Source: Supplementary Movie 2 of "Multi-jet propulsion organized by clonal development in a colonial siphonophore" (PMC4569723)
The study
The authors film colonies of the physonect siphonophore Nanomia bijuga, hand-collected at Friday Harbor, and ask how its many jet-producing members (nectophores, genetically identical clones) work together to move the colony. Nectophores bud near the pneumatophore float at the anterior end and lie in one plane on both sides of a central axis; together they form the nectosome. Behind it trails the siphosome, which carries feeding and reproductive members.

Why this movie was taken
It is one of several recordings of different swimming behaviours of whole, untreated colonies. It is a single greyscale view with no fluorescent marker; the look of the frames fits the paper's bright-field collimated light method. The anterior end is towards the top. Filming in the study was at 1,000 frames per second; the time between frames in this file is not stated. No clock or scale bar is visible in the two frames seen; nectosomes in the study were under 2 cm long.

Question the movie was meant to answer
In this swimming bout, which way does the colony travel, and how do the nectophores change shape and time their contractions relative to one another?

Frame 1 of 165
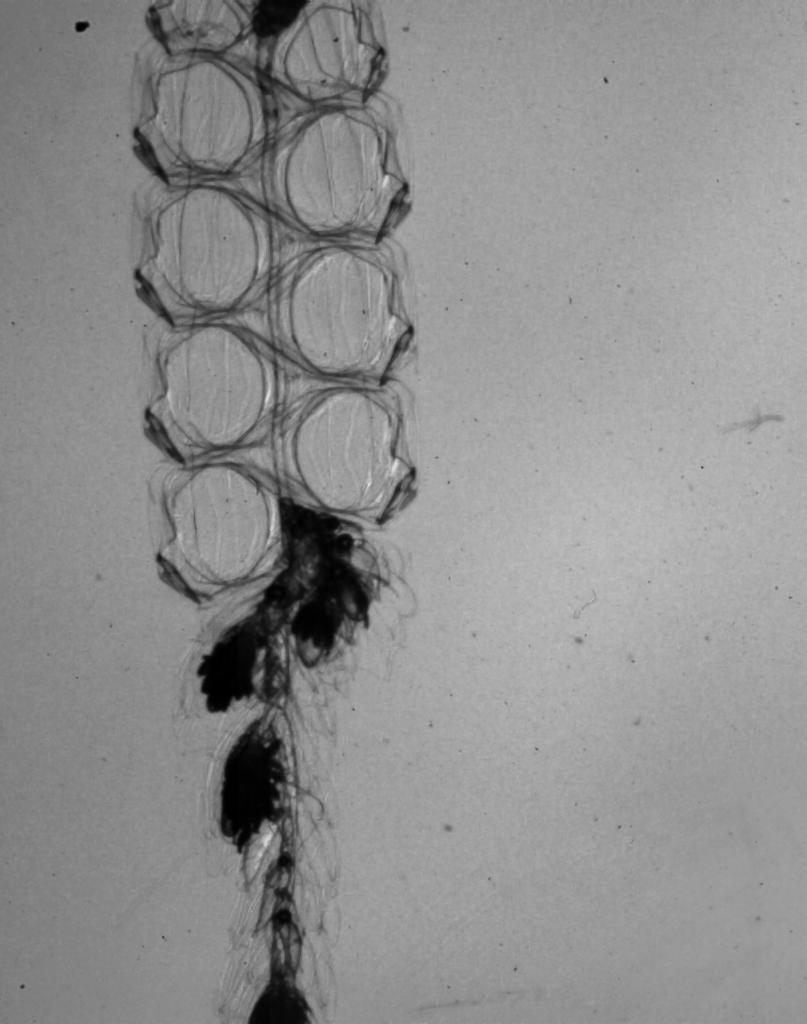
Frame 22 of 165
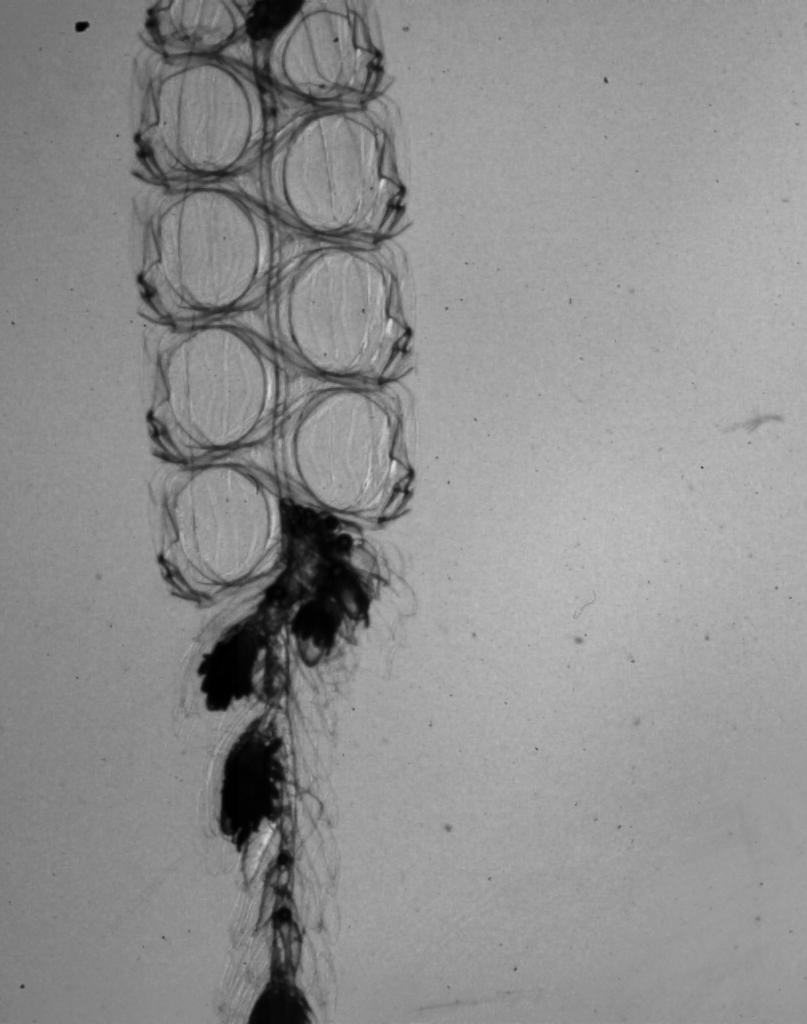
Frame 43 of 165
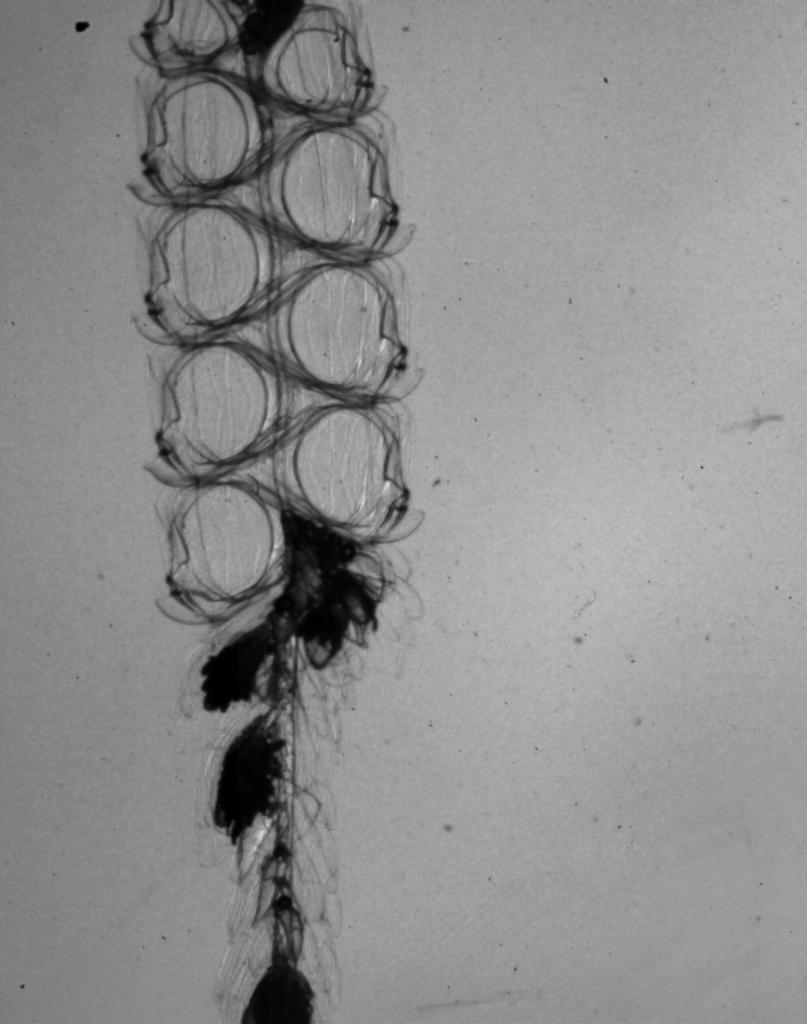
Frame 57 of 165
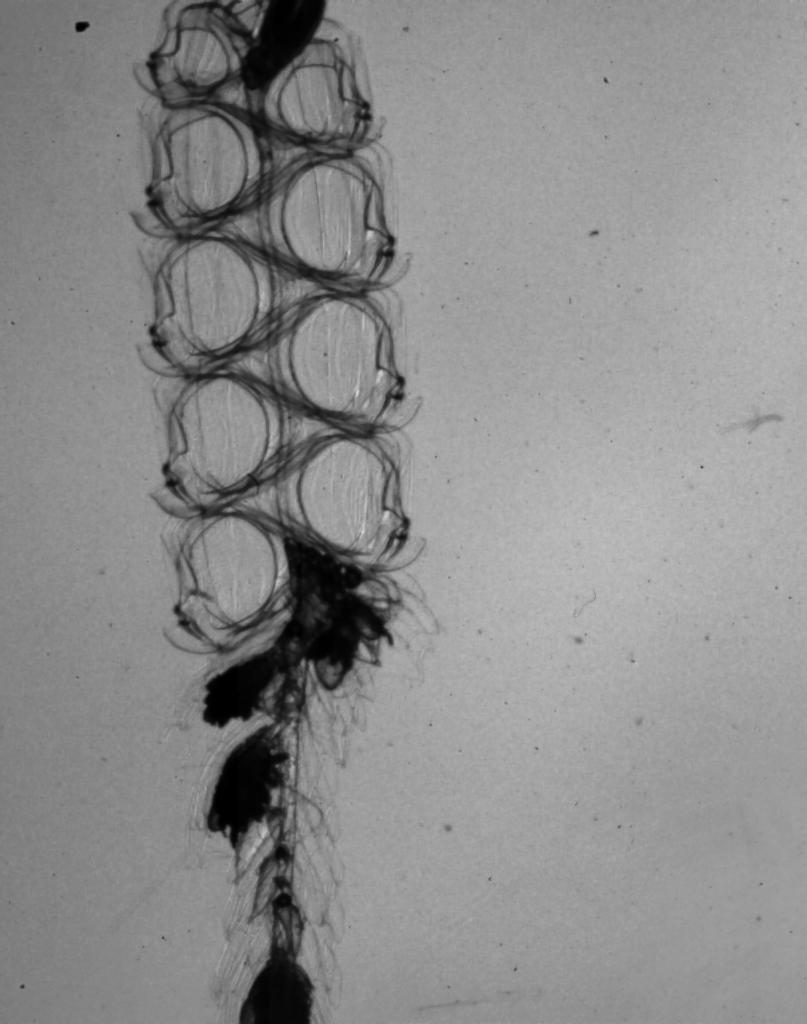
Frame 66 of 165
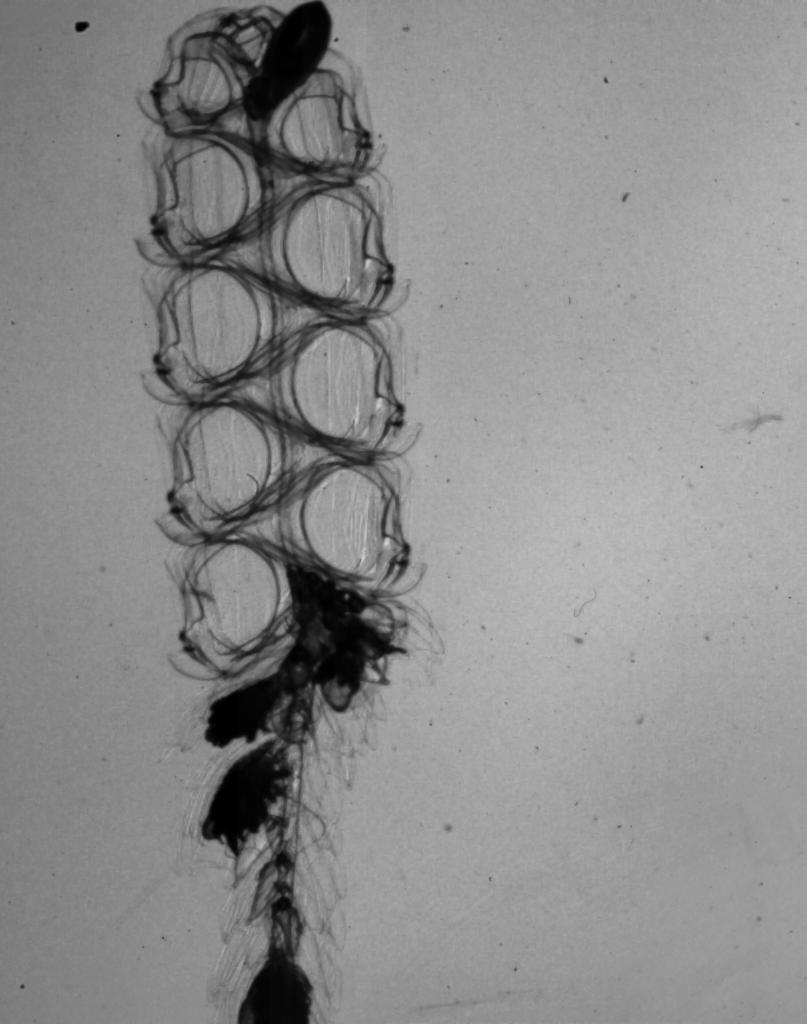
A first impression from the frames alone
Two-step start: velar folds loosen almost together, then flaps evert from front to rear. The frame-by-frame notes record the velar folds loosening in every bell at nearly the same time (about frame 10). The flaps then appear at the front bells about five to seven frames before the rearmost (17 to 25), while the cavities are still nearly full. The sheets agree: at 22 to 24 the flaps are still small at the rear bells, and by 29 to 33 they are clear in both rows. If one excitation wave set all the timing, both steps should be staggered. A simultaneous first step and a staggered second step could mean two signals, for example a fast one that releases the velum and a slower one that drives pressure or velar muscle. They could also mean one near-simultaneous signal, with larger, older rear bells taking longer to build pressure. The order is seen; the cause is inference.

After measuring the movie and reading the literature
Bell lips loosen in sequence, not together
In one reverse swim, the lips of the seven full-sized bells measured loosened from front to rear with about the same small delay as their later flaps, so the reported simultaneous first step is not seen there; two small, partly cropped front bells gave unclear times.

Tests first. The claim needs loosening and flap timed separately in each bell, with whole-body movement removed, and a second reverse bout. The timing was done; with movement removed it splits by bell, and no second reverse bout exists among the movies.

The first reader saw a reverse swim start in two steps: the folds of every velum loosening together near frame 10, then flaps turning out from front to rear, perhaps under two signals. The two steps are real. Magnified strips show each folded lip opening, then a flap swinging into clear water while the cavity is still nearly full. The flaps do appear front to rear, over 6.6 frames on the left and 2.8 on the right.

The simultaneous first step is not seen in the seven mature bells. Loosening there follows 8.0, 9.8, 10.7, 12.8 on the left and 7.8, 9.1, 10.1 on the right, with 5 of 5 neighbouring pairs in order. Its slope, 1.02 frame per 100 px, matches that of the flap, 1.03, and the gap slope is 0.02 with a wide interval, -0.40 to 0.43. Two other measures, one corrected for movement, also show the stagger in these bells. Change maps show it by eye.

The two small front bells go against this. They sit near the frame edge and are moving from the start. Once movement is removed they score late, the all-bell loosening slope shrinks to 0.13-0.38, and the gap lengthens rearward at 5 of 5 thresholds. I therefore limit the claim to seven of nine bells in one bout, and leave the two-signal idea a small chance.

Among mature bells of similar size, one excitation passing down the stem and starting a similar sequence in each bell is the simplest account. The cause is inferred: no potentials were recorded, and scale and file interval are not stated. In two forward bouts lips also start in sequence, from the third pair outward in Movie 4 and with the rearward visible pair first in Movie 1, so stagger occurs in all three 'synchronous' bouts measured.

The source paper shows velum eversion, synchronous reverse contraction and reverse jet angles, without onset times per bell. A 2026 study already reports rapid stem conduction, per-bell velum delays and a velum sequence about 12 ms apart. Little is left as new.

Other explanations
(1) Two signals, one fast and near-simultaneous, one slower (first reader). For: the all-9 motion-corrected gap slope of 0.61-0.86 frame per 100 px. Against: it vanishes within error in the 7 mature bells, where loosening is itself delayed. Two signals of similar speed cannot be excluded by video. About 0.15.
(2) One simultaneous signal, larger rear bells slower to build pressure. Against: loosening is already delayed among mature bells of similar size. For: the left front bell L0 has a short motion-corrected gap, as a small fast bell might. About 0.08.
(3) Passive pushing by front bells. For: float and front shift by frame 5. Against: first changes are local to each lip while neighbouring medial walls have moved only about 0.1-0.4 px. About 0.05.
(4) Viewing angle and cropping. Probably explains the right row's later flap score (2.3 +/- 0.5 frames) and part of the L0/R0 disagreement; does not explain a trend within each mature row. About 0.07 as the whole account.

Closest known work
Nearest: PMC13327542 (opened), J Exp Biol 2026, Nanomia septata (formerly N. bijuga). Same: per-bell velum onset delays, rapid spread along the stem, stem conduction 0.33-0.9 m/s at 10 C, and a velum sequence in stimulated preparations of orifice constriction then Claus-fibre contraction about 12 ms later with the lower rim bulging. Differs: stimulated preparations; the per-bell delays are for posterior stimulation and forward configuration; in the passages read, no comparison of two velum stages along the rows in an unstimulated reverse swim. That comparison, in one bout, is all that is left as new.
PMC6784285 (opened by keyword): reverse swimming by velum redirection; says all nectophores fire synchronously.
PMC8987731 (opened by keyword): reviews giant axons giving concerted swims in Nanomia.
Mackie 1964/1973/1978 and Norekian and Meech 2020 not opened; known through these papers.

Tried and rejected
Changed-pixel loosening for all 9 bells gave a clean slope (0.92, p 0.0007) and flat gap, but it also counts whole-lip movement, so I no longer rest the claim on the front two bells. Motion-corrected and fold-brightening scores support the stagger in the 7 mature bells and not reliably in all 9. Medial-wall tracking bounds early body motion but gave no usable wall-onset times. A test in a second reverse bout could not be run: none is supplied.

